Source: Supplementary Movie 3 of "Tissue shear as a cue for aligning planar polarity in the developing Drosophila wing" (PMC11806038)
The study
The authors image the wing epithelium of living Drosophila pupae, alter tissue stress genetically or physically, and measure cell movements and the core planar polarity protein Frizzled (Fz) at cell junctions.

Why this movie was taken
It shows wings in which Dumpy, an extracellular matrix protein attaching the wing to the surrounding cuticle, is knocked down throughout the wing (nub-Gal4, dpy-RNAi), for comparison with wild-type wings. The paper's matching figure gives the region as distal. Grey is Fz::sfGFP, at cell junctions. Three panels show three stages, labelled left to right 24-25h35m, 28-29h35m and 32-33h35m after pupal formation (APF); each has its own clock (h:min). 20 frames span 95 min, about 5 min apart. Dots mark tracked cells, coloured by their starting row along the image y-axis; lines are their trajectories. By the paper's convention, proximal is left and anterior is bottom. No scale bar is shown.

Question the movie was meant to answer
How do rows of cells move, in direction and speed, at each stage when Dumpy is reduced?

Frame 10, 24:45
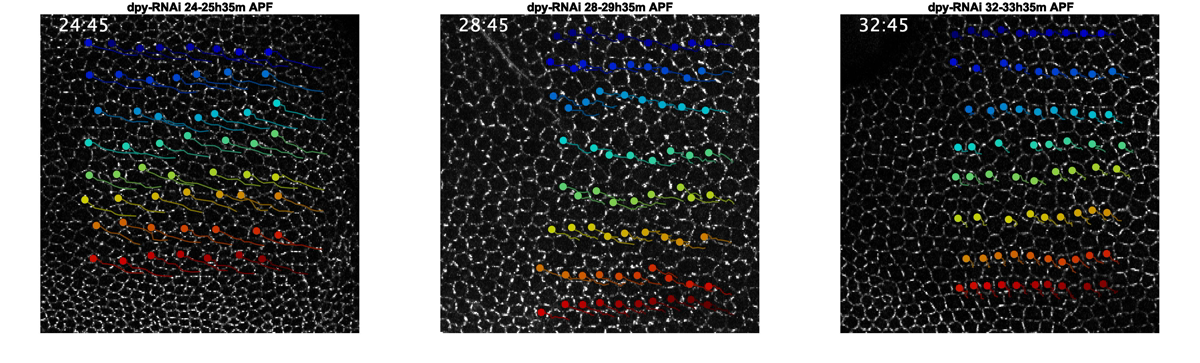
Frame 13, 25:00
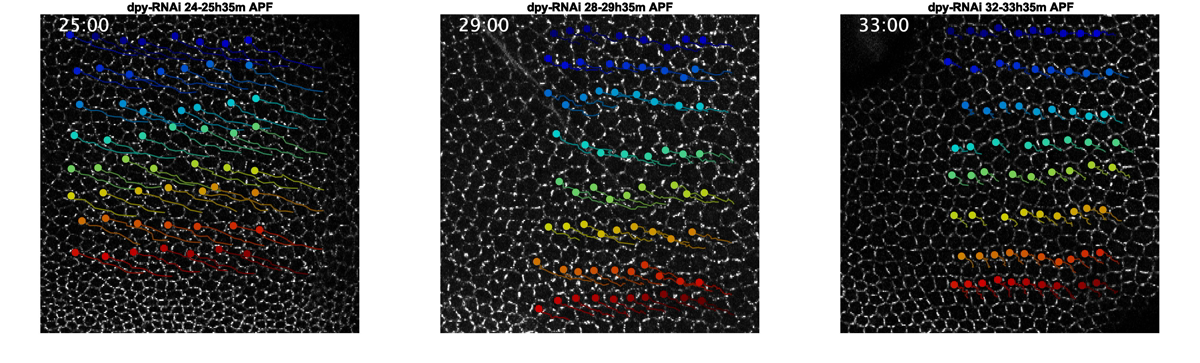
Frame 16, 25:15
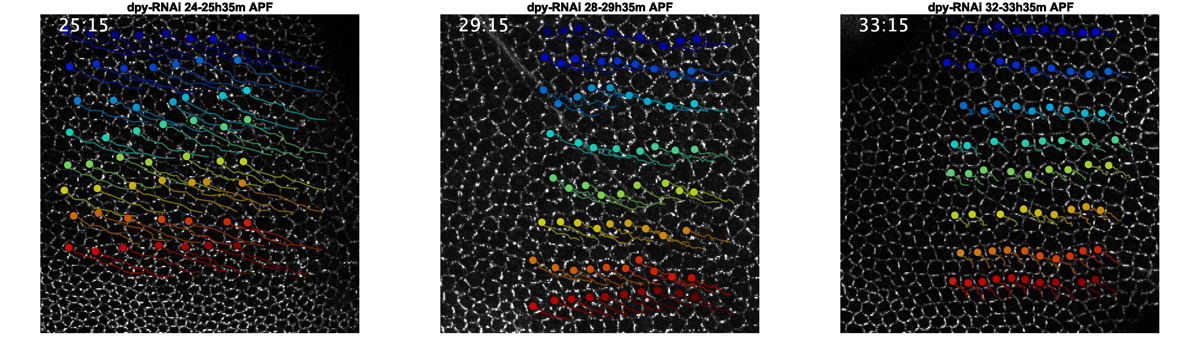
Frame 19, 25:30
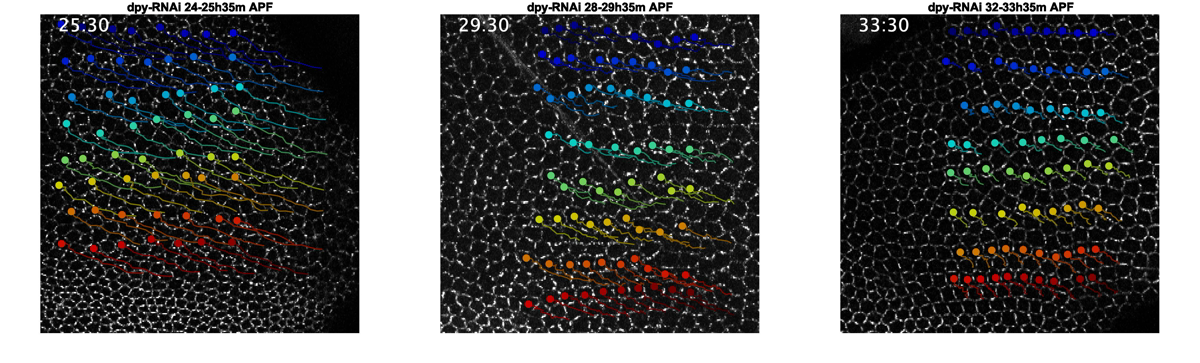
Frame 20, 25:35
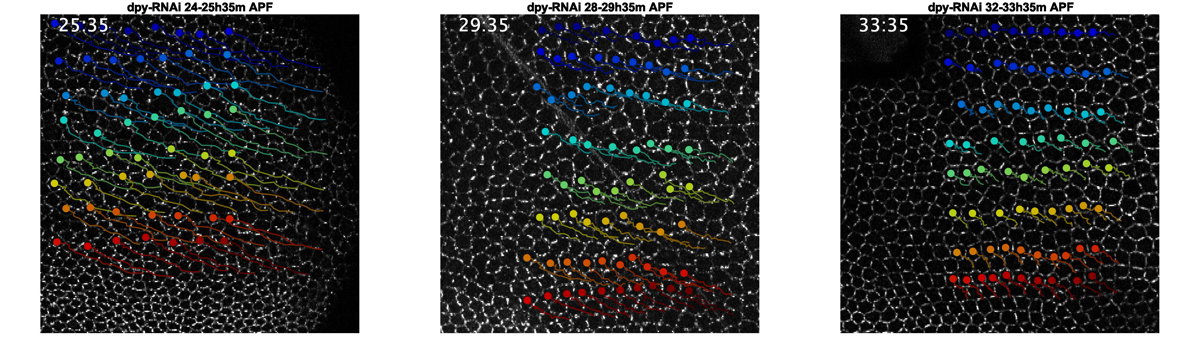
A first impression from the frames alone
The 24 h sheet shears or fans as well as translating: distal ends of middle and posterior rows swing further posteriorly, but the most anterior rows do not. Seen in frames: rows that start nearly level are tilted by the end. In the middle and posterior rows the more distal cells shift posteriorly more than the proximal ones, by very roughly a fifth to two fifths more. In an anterior row inside the close-up the gradient is absent or slightly reversed. Rigid drift would shift all cells equally, and rigid rotation would tip every row by the same angle, so neither alone accounts for this. Inference: part of the motion is real tissue deformation. Residual attachment may be uneven around the margin, letting the posterior-distal side swing while the anterior side is held or guided. The notes describe posterior tilt of the paths but not this gradient along and between rows.

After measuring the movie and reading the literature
One fly wing sheet deforms while sliding back
In the one fly wing available with reduced anchoring to its casing at this stage, the sheet does not slide back rigidly in the image: in four of eight tracked rows the cells nearer the tip shift sideways more than those nearer the body, and in the two front-most rows they do not.

When Dumpy, the protein that tethers the wing to its cuticle, is reduced, the distal blade slides back towards the hinge. Does the 24 h sheet move as a block or deform on the way?

First, what could not be tested. There is one 24 h dpy-RNAi wing, no z-stack and no label of remaining tethers. So the claim covers one wing, in projection, and its cause is untested.

In that wing the motion is not rigid. I tracked 55 of 57 marked cells and used 53. All rows move by about (-85, -33) pixels, proximally and posteriorly. In 4 of 8 rows, rows 1 to 4, distal cells move 1.2 to 1.5 times as far posteriorly as proximal cells; in the two most anterior rows the ratio is 0.84 and 1.03. Rows 0 and 5 are not clear. The middle-to-anterior difference in slope is 0.068, CI 0.039-0.099, with groups set after seeing the rows; it is small at frame 10 and larger by frame 16. A bigger effect is shortening along the proximodistal axis, about 7%, nearly all after frame 10.

Grey-level flow with overlays masked agrees that the middle gradient exceeds the anterior one, but gives the anterior rows a small slope of the same sign (-0.020) where the dots give +0.015. 'Weaker' is safe; 'absent' or 'reversed' is not. Half-row blocks are too noisy to confirm the pattern.

Wild-type distal wings do not show it (0 of 3 panels), and nor do the dpy-RNAi panels at 28 h (reversed) and 32 h (flat). Controls in Movies 5 and 6 appear to be the 28 h wing again.

The best reading, inferred, is oblique contraction of a blade without its distal tether. Etournay and colleagues showed that dumpy-ov1 wings retract distally, lose area and keep anterior and posterior tethers. That the anterior side is 'held' is weak: those rows travel almost as far. The main rival is foreshortening: the wing edge enters the field over the same frames. Sharpness changes little and shortening is not confined to the edge, but the rival stands without z data.

The source paper plots part of this: Supplementary Fig. 5c shows vy rising from proximal to distal columns. It treats this component as low and uses absolute local gradients. Row dependence and timing are what is left, a modest detail in one wing.

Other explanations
1. Projection of a curved or tilting sheet (about 0.33). For: the wing edge enters as a dark crescent at upper right during frames 10-20, when the gradient grows; the movie is 2D. For stress analysis the Methods name maximum projection; I did not find the projection used for this movie. Middle-distal hull area falls 7442 to 6865 px2 while basin counts (37 to 29) are noisy, so shrinkage and foreshortening cannot be told apart. The distal third shortens most (-0.084). Against: sharpness and brightness there fall only modestly (7.2 to 6.5; 23.1 to 20.8); the proximal and central thirds also shorten (-0.055, -0.057); a plane tilting rigidly would give one gradient for all rows. Not excluded.

2. Stage drift or rigid rotation as the full account (about 0.02). Drift cancels from gradients; rotation gives equal duy/dx in all rows and no dux/dx. A rotation part of about -1.4 degrees is present but leaves 6.7 px.

3. Tracking noise or a few rearranging cells alone (about 0.05). For: rms residual about 3.5 px per axis; a few distal cells of rows 2-3 weigh heavily (a check map); block fits are not significant. Against: grey-level flow agrees for the middle rows.

4. Ordinary wild-type distal flow (rejected on 3 WT distal panels): at 24 h weak opposite slopes, +0.009±0.003, +0.009±0.005, +0.006±0.003 per h. WT wings are one per panel.

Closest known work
Nearest: PMC4574473 (Etournay 2015; opened, passages). Same: excess retraction from the distal cuticle, failed PD elongation, blade area loss, distal tether lost with anterior and posterior ones retained, splayed stress. Differs: ov1 allele; no row-dependent posterior swing at 24-25.6 h in the passages read.

PMC11806038 (source; opened): column-averaged vy gradient plotted for this stage; no row dependence, no signed tensor.

PMC7617321 (opened, passages): dpy-RNAi lowers PD tension, divisions more AP-oriented; no such flow map in the passages read.

PMC8520396, PMC2930355: search hits only, not opened (dumpy wing-shape genetics).

Left as new: only the row dependence and timing, in one wing.

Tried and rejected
Movie 1's 24 h panel lost dots at large stage jumps; a consensus-shift tracker still kept 31 of 63, so it was not used. Positive control: the fit recovers the known WT proximal row gradient at 28 h (dux/dy -0.104±0.007 per h). Cell 36 merged with 39 in the last frame and was excluded. Half-row block gradients were too noisy to map strain. Basin counts scatter too much to separate cell shrinkage from foreshortening. Quadratic beats affine for uy (3.56 against 3.87 px) but not for ux (3.80 against 3.66) in cross-validation. The x-y interaction of uy is +2.98±1.24 at dpy 24 h, -2.75±0.56 at dpy 28 h, and weakly positive in WT proximal 28 h (+0.93±0.52).

